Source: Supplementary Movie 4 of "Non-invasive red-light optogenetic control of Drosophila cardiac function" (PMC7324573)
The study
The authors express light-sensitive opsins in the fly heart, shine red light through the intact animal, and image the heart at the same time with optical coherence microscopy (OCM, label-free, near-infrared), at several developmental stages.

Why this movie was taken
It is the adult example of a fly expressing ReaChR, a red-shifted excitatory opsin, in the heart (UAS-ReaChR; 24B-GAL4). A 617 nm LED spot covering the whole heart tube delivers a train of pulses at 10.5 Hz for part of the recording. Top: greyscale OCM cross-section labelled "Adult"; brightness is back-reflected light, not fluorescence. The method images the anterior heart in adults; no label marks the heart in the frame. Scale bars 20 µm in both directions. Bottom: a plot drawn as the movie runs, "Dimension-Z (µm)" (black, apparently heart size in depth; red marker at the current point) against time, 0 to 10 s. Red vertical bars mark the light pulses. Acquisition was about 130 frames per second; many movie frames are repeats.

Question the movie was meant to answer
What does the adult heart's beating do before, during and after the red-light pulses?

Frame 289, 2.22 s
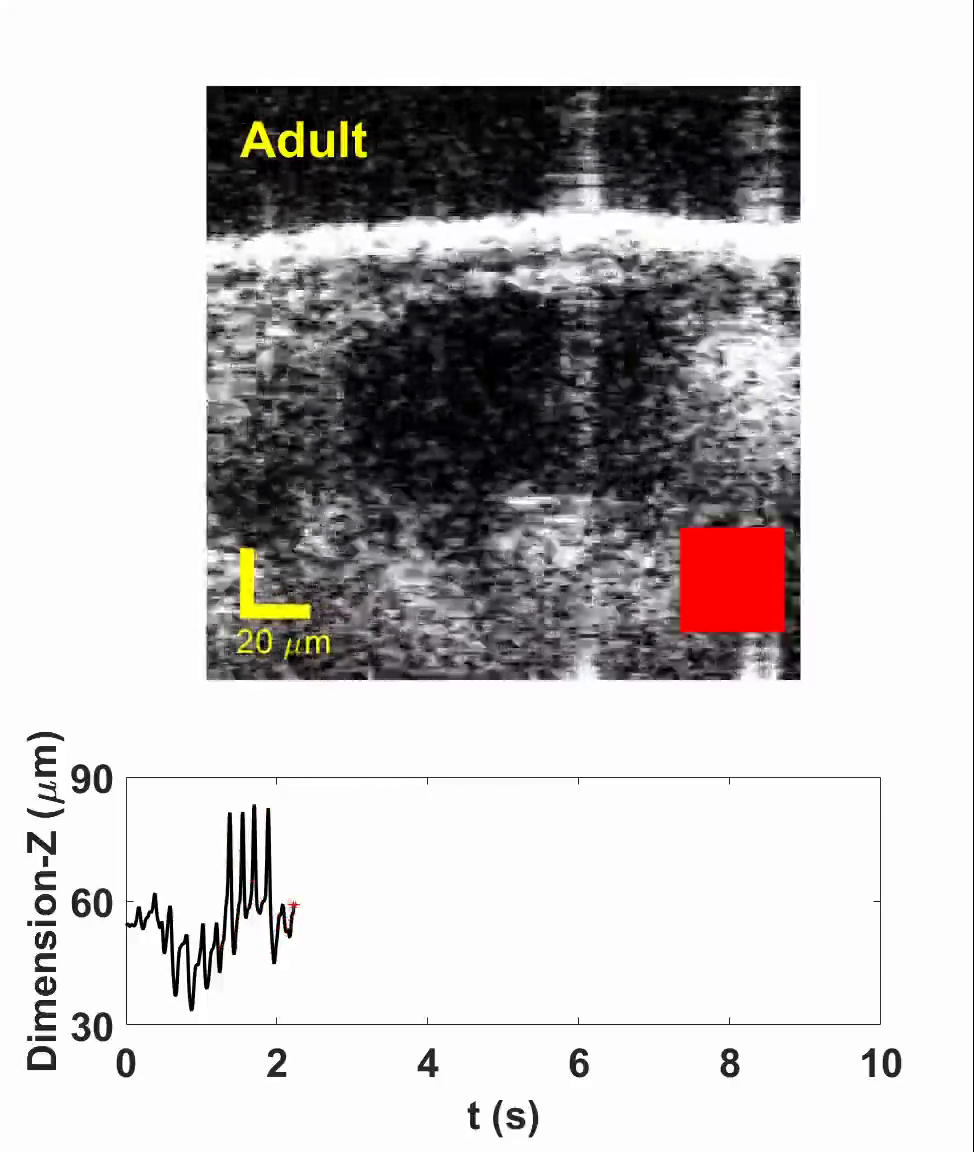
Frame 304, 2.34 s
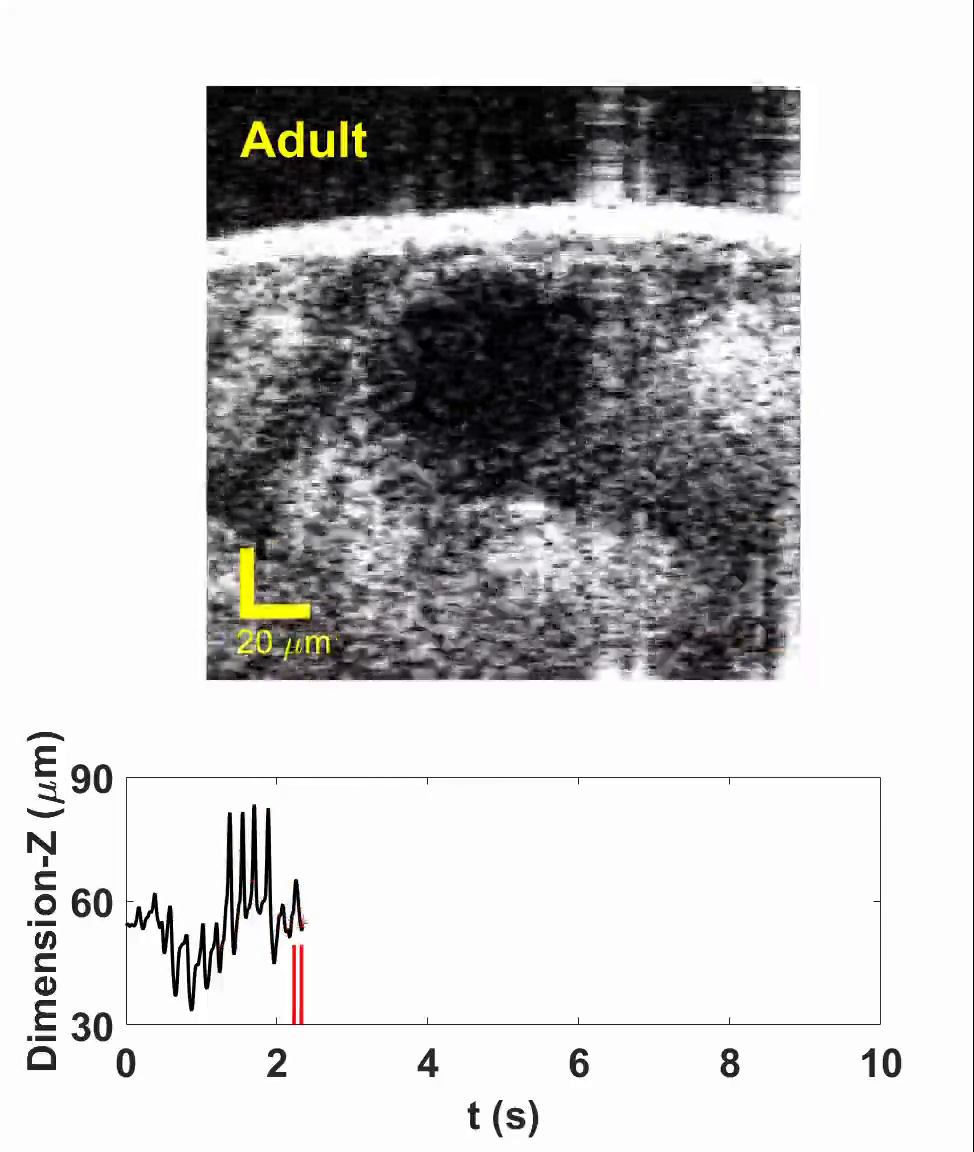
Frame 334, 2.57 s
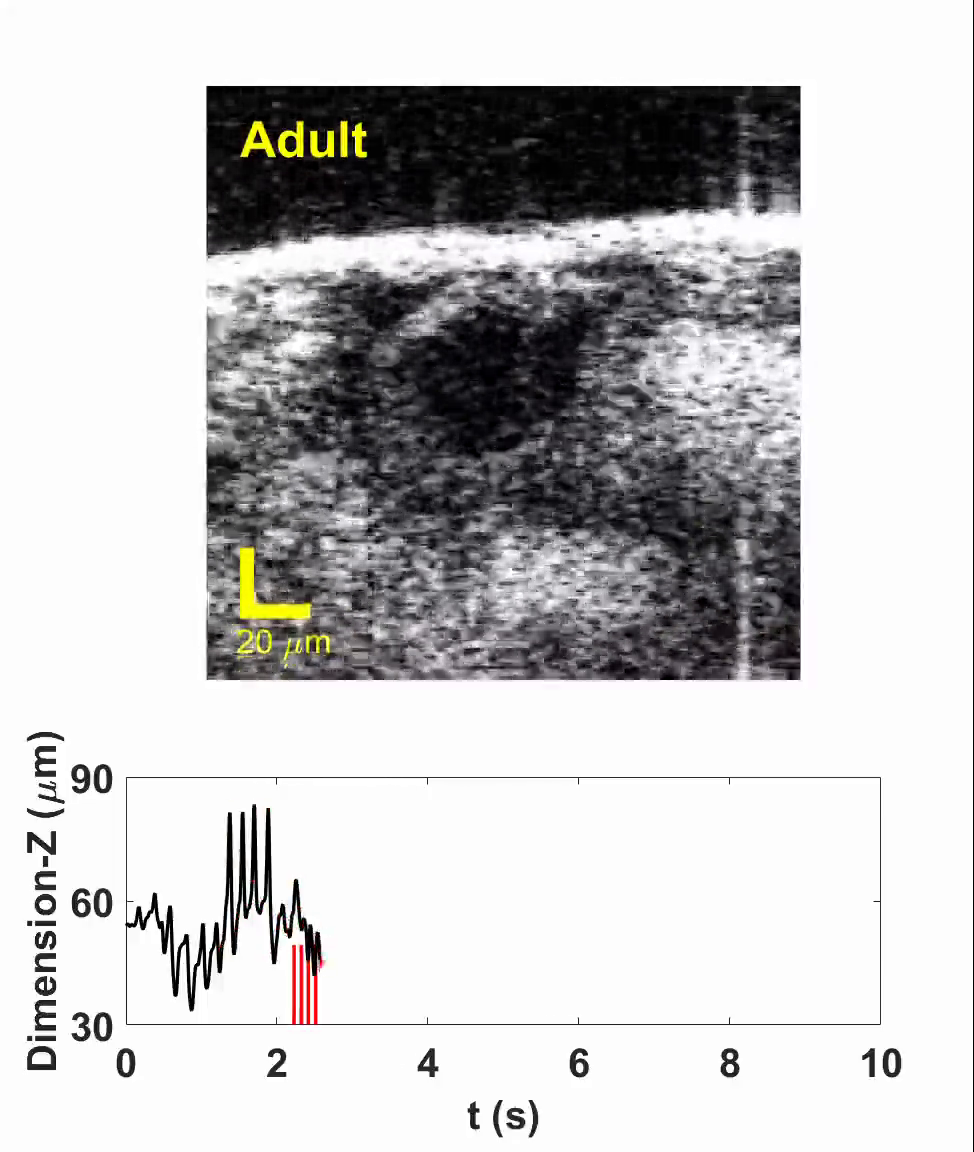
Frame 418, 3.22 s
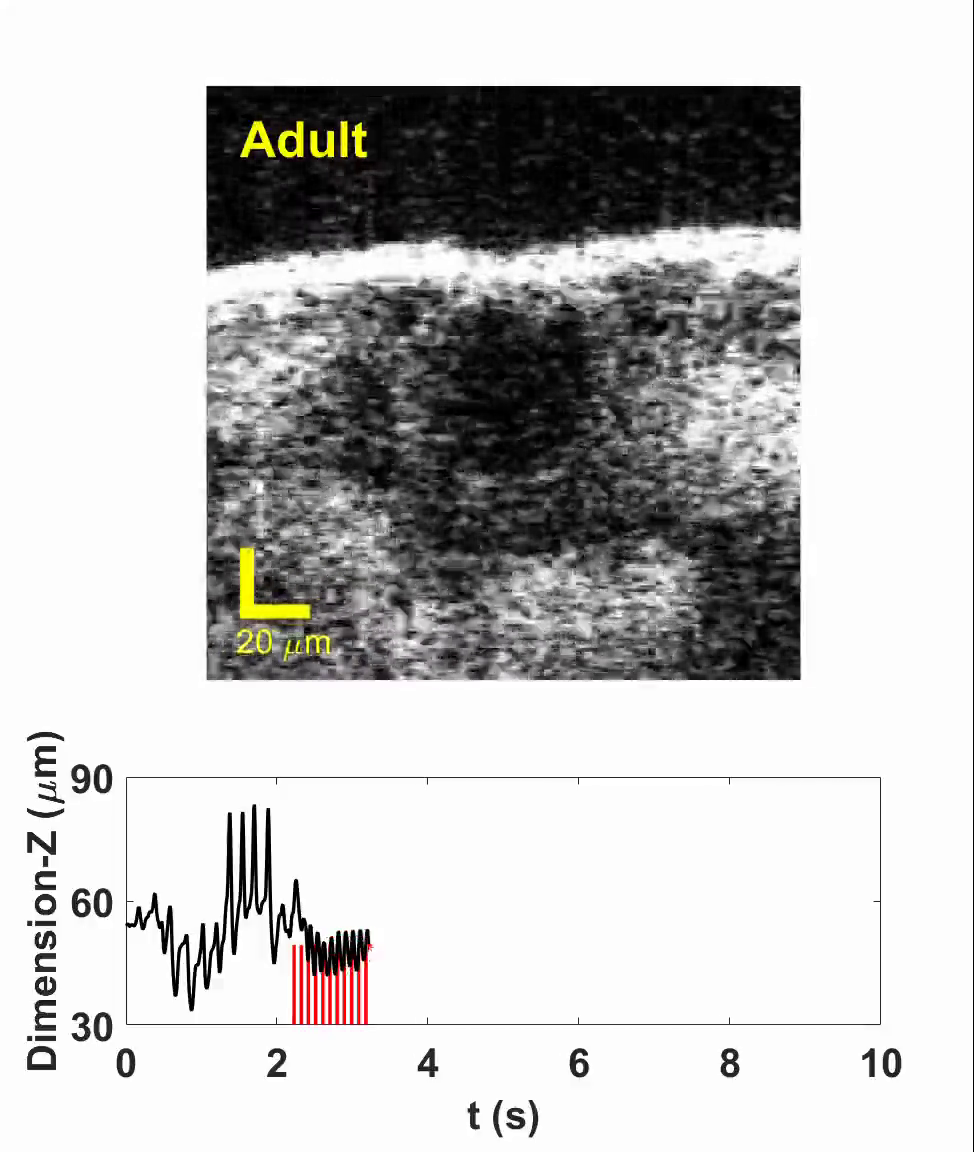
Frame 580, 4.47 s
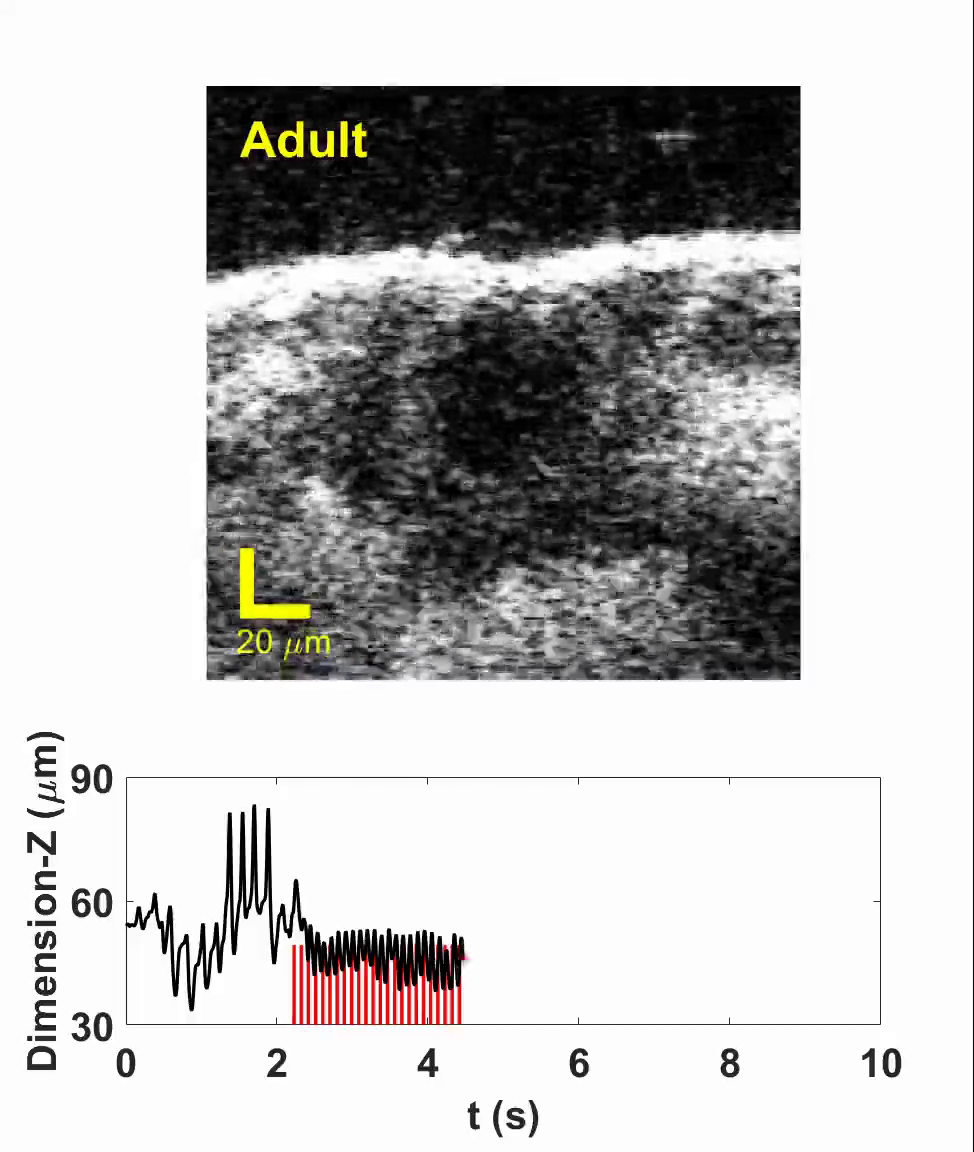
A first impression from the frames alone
During pacing the heart gradually stops reopening fully and answers each flash later, yet never drops a beat. Seen: about 50 flashes each draw one sideways squeeze. Relaxed width falls from about 68 to 57 µm, while squeezed width changes less (about 48 to 43-44 µm). Peak squeeze moves from about 50 ms to 60-65 ms after the flash. Known: ReaChR closes slowly, with a time constant near 360 ms in cultured cells (cited in the notes), against 95 ms between flashes. Inference: a standing inward current builds up, holding residual calcium, shortening refilling and slowing conduction or force development. The heart would then be captured in rate while losing filling, a cost that a beat-rate readout would miss. Slow movement of the heart through the plane is the main alternative.

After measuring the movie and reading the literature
Light-paced fly heart reopens less, responds later
In one adult fly whose heart was driven by red flashes at 10.5 per second, the heart kept the rhythm, but over five seconds it reopened about a sixth less widely and squeezed roughly 15-20 milliseconds later, while the body surface also twitched and shifted with the flashes.

A heart driven by flashes must fire on each flash and refill before the next. The paper scores only the first. I asked whether the second degrades in this adult. The causal tests, calcium, voltage, another opsin, another plane, a second adult, cannot be run on these files, so what follows is one animal and one train.

The observation holds. Relaxed lumen width falls from 66 to 55 µm while squeezed width stays near 40-42 µm, with two threshold rules. The squeeze phase moves from 45 to 62 ms after the marked flash, and half-closing and half-reopening both slide later; with the drawn bars as clock the shift is about 14 ms. Rhythm stays at 10.4-10.5 Hz; 50 of 51 cycles exceed 8 µm.

The surroundings move too. The cuticle hardly follows the spontaneous beat, but during flashes it bobs about 3 µm, fading below 1 µm and lagging progressively. It sinks during the train and moves abruptly at its end. The 24B driver places opsins in larval body-wall muscle; that this adult's body muscle is driven is my inference. About half the narrowing occurs while tissue is being displaced. In pulses 20-50 the tissue is stationary (correlation 0.99), yet relaxed width still loses 6.4 µm.

The proposed mechanism is only partly supported. ReaChR leaves residual current in rat cardiomyocytes, but peak current also falls and kinetics slow. Accumulation at 360 ms should finish in about 1.5 s; the fast model fits badly, while slow saturation and a straight line are indistinguishable. Fatigue or incomplete relaxation near the adult limit of about 11 Hz fits as well.

Results against this reading: narrowing is absent in 3 of 3 younger animals paced at 3-5 Hz, judged by eye; the lag grows significantly in only 1 of those 3; segmented area rose rather than fell; recovery coincides with tissue motion; and the last drawn flash is irregular, so a timing mismatch is unlikely but open.

The paper's adult strip and the movie's depth trace show reduced excursion or size without comment; Figs 1 and 3-5 were read only as legends. 'Loss of filling' is untested. This is a single-animal case of known use-dependent opsin and muscle behaviour, with an unremarked body-wall confound.

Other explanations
1. Reader's mechanism as sole cause: standing current with tau about 360 ms. About 15%. For: residual ReaChR current documented. Against: that saturates in about 1.5 s; the 0.36 s model fits worse (squared error 3626) than a linear drift (2347), and the lag still grows after 1.4 s (0.47±0.07 ms per pulse). Slow models (tau 3 or 6 s: 2373, 2340) fit as well as linear, so slow accumulation is not excluded.
2. Body-wall contraction or plane shift alone. About 30%. For: cuticle twitch; tissue correlation only about 0.7 at train start and 0.55 at train end; about 7.9 of 14 µm narrowing falls in pulses 2-20 while tissue is moving; relaxed width correlates with cuticle position over the train (r = -0.53). Against: narrowing continues with stationary tissue, and in the second part that correlation is weak and reversed (r = +0.28). Motion through the section or rising body tone cannot be excluded.
3. Clock mismatch between drawn flashes and images, for delay only. About 10-15%. For: near-linear drift of 0.3-0.5%, similar in larva (0.34%); the last drawn flash is about 18 ms late in this movie and irregular in the others, so drawn marks are not perfectly regular. Against: early and late pupae show no significant drift, and cuticle slips more than heart (0.87% vs 0.40%). It cannot cause narrowing.
4. Threshold or contrast artefact. Under 5%: two rules agree.

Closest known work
Nearest: PMC8448166 (opened). Same opsin, 617 nm light and 1-10 Hz 10-ms trains in rat cardiomyocytes; rising residual current and voltage, falling peak current, slower activation and closing. Differs: currents and voltage in culture over 30 s, no contraction. What is left as new is only the mechanical course in one intact fly and its flash-locked body surface motion.
PMC6789470 (opened in part): 24B-GAL4 opsins act in larval body-wall muscle m6 as well as heart; larva, other opsins, no pacing train.
PMC4758921 (opened in part): 24B with ChR2.XXL in larva, rate only.
PMC12730019 and PMC10509767 (abstract listings only): tachypacing reducing fly heart wall contraction; optical pacing in awake mice.

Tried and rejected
Clock error as the full cause of the lag: not supported by the pupal movies or by cuticle against heart phase, but not excluded. My first bar timings for larva and early pupa used a wrong plot axis and gave false drifts, corrected in a check. Lumen area: unreliable and rising. Own depth measure: too noisy. Dropped beats: none found. Saturating drift with tau 0.36 s: poor fit; tau 3-6 s not distinguishable from linear. A check of the plot's time base worked only after 8 s. Cuticle phase in the first two windows of a check has large bootstrap error from wrap-around; a check is used instead.

